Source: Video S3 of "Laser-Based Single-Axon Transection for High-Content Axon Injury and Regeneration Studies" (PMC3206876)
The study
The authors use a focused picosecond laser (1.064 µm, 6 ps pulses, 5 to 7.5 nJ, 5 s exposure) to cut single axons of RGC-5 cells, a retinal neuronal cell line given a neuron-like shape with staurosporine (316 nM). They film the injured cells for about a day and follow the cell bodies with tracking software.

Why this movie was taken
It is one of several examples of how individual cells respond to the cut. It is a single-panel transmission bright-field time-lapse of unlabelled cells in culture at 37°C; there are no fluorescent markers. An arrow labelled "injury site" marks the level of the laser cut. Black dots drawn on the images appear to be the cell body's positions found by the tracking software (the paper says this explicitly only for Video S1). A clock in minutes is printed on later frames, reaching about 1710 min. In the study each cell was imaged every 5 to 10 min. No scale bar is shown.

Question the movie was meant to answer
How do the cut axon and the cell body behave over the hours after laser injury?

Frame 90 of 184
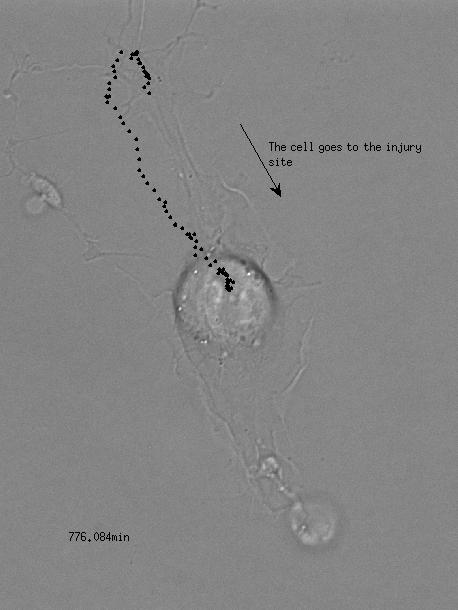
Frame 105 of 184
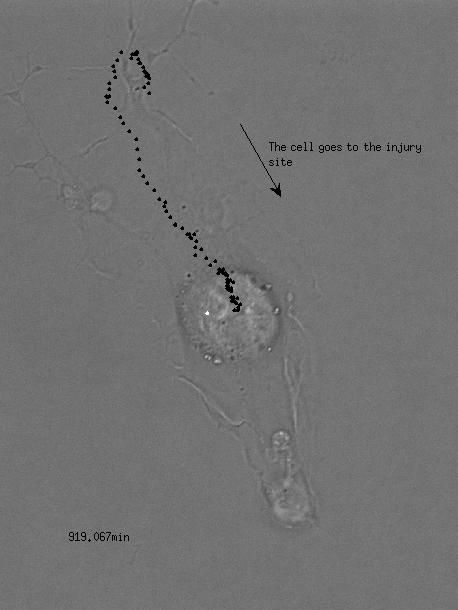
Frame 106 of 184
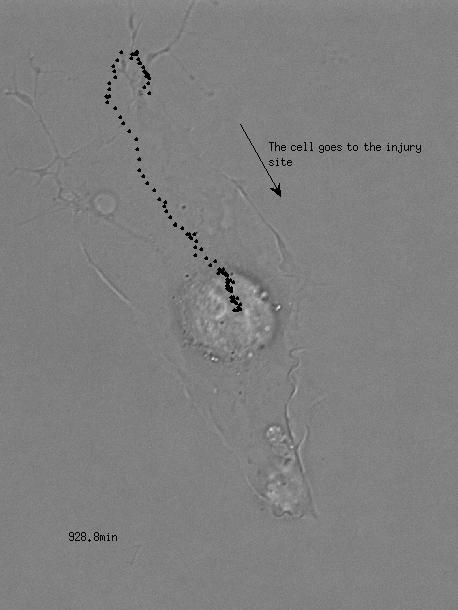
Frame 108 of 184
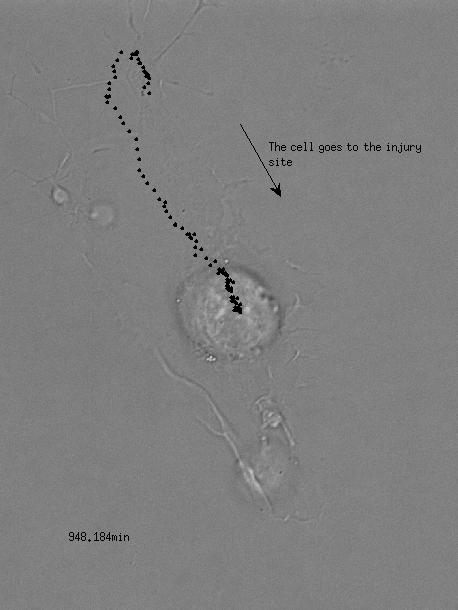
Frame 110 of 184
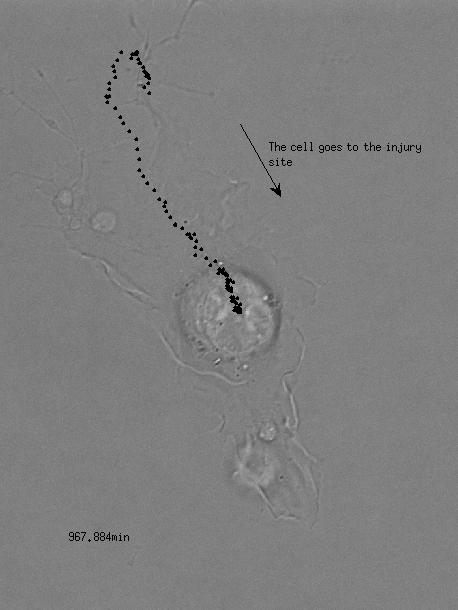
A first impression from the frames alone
Severed terminal is hauled toward a nearly stationary soma in steps, possibly on the lamella's upper surface. Seen: the terminal holds its place for about 13 h, then moves somaward after the sheet's folded margins reach it, with pauses and sideways steps, while the soma barely advances. The sheet's tip continues beyond the terminal (frames 110-116), and the terminal has a blurred outline. Established: particles bound to a lamella's upper surface can ride rearward actin flow. Inference: the cell may be transporting its own amputated piece like a bead in a retrograde-flow assay; engulfment or contraction of a residual thread are alternatives.

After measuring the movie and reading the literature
Cut-off axon tip drawn back toward its cell
In one filmed cell, the severed and rounded-up axon tip sat still for hours and then, about 14 hours after the cut and around the time a thin sheet spread out from the cell reached it, moved in uneven steps more than halfway back to a cell body that itself hardly moved.

What could not be tested comes first: with no label, depth, drug or thread cut, the force that moves the terminal is inferred, and the case is one cell.

After the cut, the far end of the axon rounded up and then kept its place over frames 48-86 to within 1.5 px SD. The cell body came down toward the injury and slowed, and a thin sheet with folded margins spread ahead of it. By eye, folds reached the nodule on the terminal's neck at frames 62-72 and the terminal at frames 86-98. From frame 95, 13.7 h, the terminal moved toward the soma, covering 142 of 240 px by frame 133, with steps up to 16 px, pauses, two reversals and a sideways swing. The soma stayed nearly still and the sheet's tip remained behind. The observation is confirmed.

Drift does not explain it: a second rounded body on the opposite flank moved the other way in the image, from 206 to 126 px from the soma, over the same hours. The first reader did not mention it. Its origin is unknown.

Traction by the sheet is the best explanation, at about 0.6. Against it, nodule contact came over three hours before the terminal moved, and the texture test for the sheet's arrival rose on one flank only. The terminal is also joined to the nodule by a beaded thread and mostly travels 50-70 px from it, so the thread may do much of the pulling. One episode, frames 108-110, has the terminal advancing while the nodule slips back, so the thread alone seems insufficient.

The upper-surface idea is not established. The halo preceded contact and edges became sharper during hauling; folds crossing the outline fit either side. On an inferred scale the mean speed, about 0.05 um/min, is near the slow end of lamellum flow and well below beads on a lamellipodium. Engulfment is not seen by the last frame.

It does not generalise in this data set: 0 of 4 other movies repeat it, and in S1 and S2 the cell touched its fragment without hauling it. The uncontacted S4 fragment crept 17 px. The paper's text and File S1 do not report it; Figs 2 and 3 show other cells, and the remaining figures were not viewed. Rearward transport on sheets is known; a cell's own severed terminal as the load is what is left as new, as a single, testable case.

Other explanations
1. Contraction of the residual thread, or rejoining followed by retraction of the joined process: about 0.27 as main driver. For: the beaded thread is always visible and separation is mostly 50-70 px, as if towed; rejoining cannot be tested without a label. Against: at f108-110 the terminal advances while the nodule slips back (1 episode); motion waited hours after nodule contact.
2. Upper-surface ride on retrograde flow: about 0.15, a subset of the best explanation. For: folds cross the terminal's outline at f108 and f116-120. Against: crossing fits above or below; halo predates contact; far slower than lamellipodial beads.
3. Loss of adhesion with passive recoil or drift: about 0.1. For: the terminal had rounded up long before; S4 fragment creeps 17 px uncontacted. Against: 142 px with reversals, and the two bodies converge from opposite sides.
4. Engulfment: under 0.05 by f184; the terminal is still a separate rounded body below the soma.
5. Stage drift, refocus or tracking error: under 0.02; opposed motions and visual checks exclude it.

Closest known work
Nearest opened: PMC5299216 (passages), poly-D-lysine beads on a 3T3 lamellipodium carried rearward at 46 nm/s, equal to actin flow. Same: an attached object moves over a sheet toward the cell body. Differs: micron bead, fibroblast, known surface position, 10-50 times faster. Left as new: only that the load is the cell's own severed terminal, in one cell.
PMC2535565 (opened, passages): slow lamellum flow 0.05-2.5 um/min; comparable speed, no cargo.
PMC3206876 (opened): source paper; reconnection in Video S2, without hauling in our track.
PMC7255869, PMC5779230, PMC3780720 (search abstracts only, not opened): axonal fusion in worms, retraction after in vitro laser axotomy, degeneration of detached fragments in zebrafish; the parts seen do not mention hauling.
Literature searches of openly licensed titles and abstracts found no report of a neuron's sheet drawing in its own severed terminal; that is a limited search.

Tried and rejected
Upper surface from blur: rejected; halo precedes contact and the edge sharpens during hauling.
Fast bead-on-flow: disfavoured by speed, subject to an inferred scale.
Towing by the thread alone: disfavoured by one episode, f108-110, not excluded.
Background registration for drift: uninformative.
First nodule tracker locked on folds; discarded. Second lost the nodule from f115; redone from f116.
Second-body track before f91: off target, unused.
Texture test of sheet arrival: left flank only and noisy, right flank negative.
S2 nodule displacement of 72 px: probably template slip, unused.
Repetition: absent in 4 of 4 other movies, including two with contact.

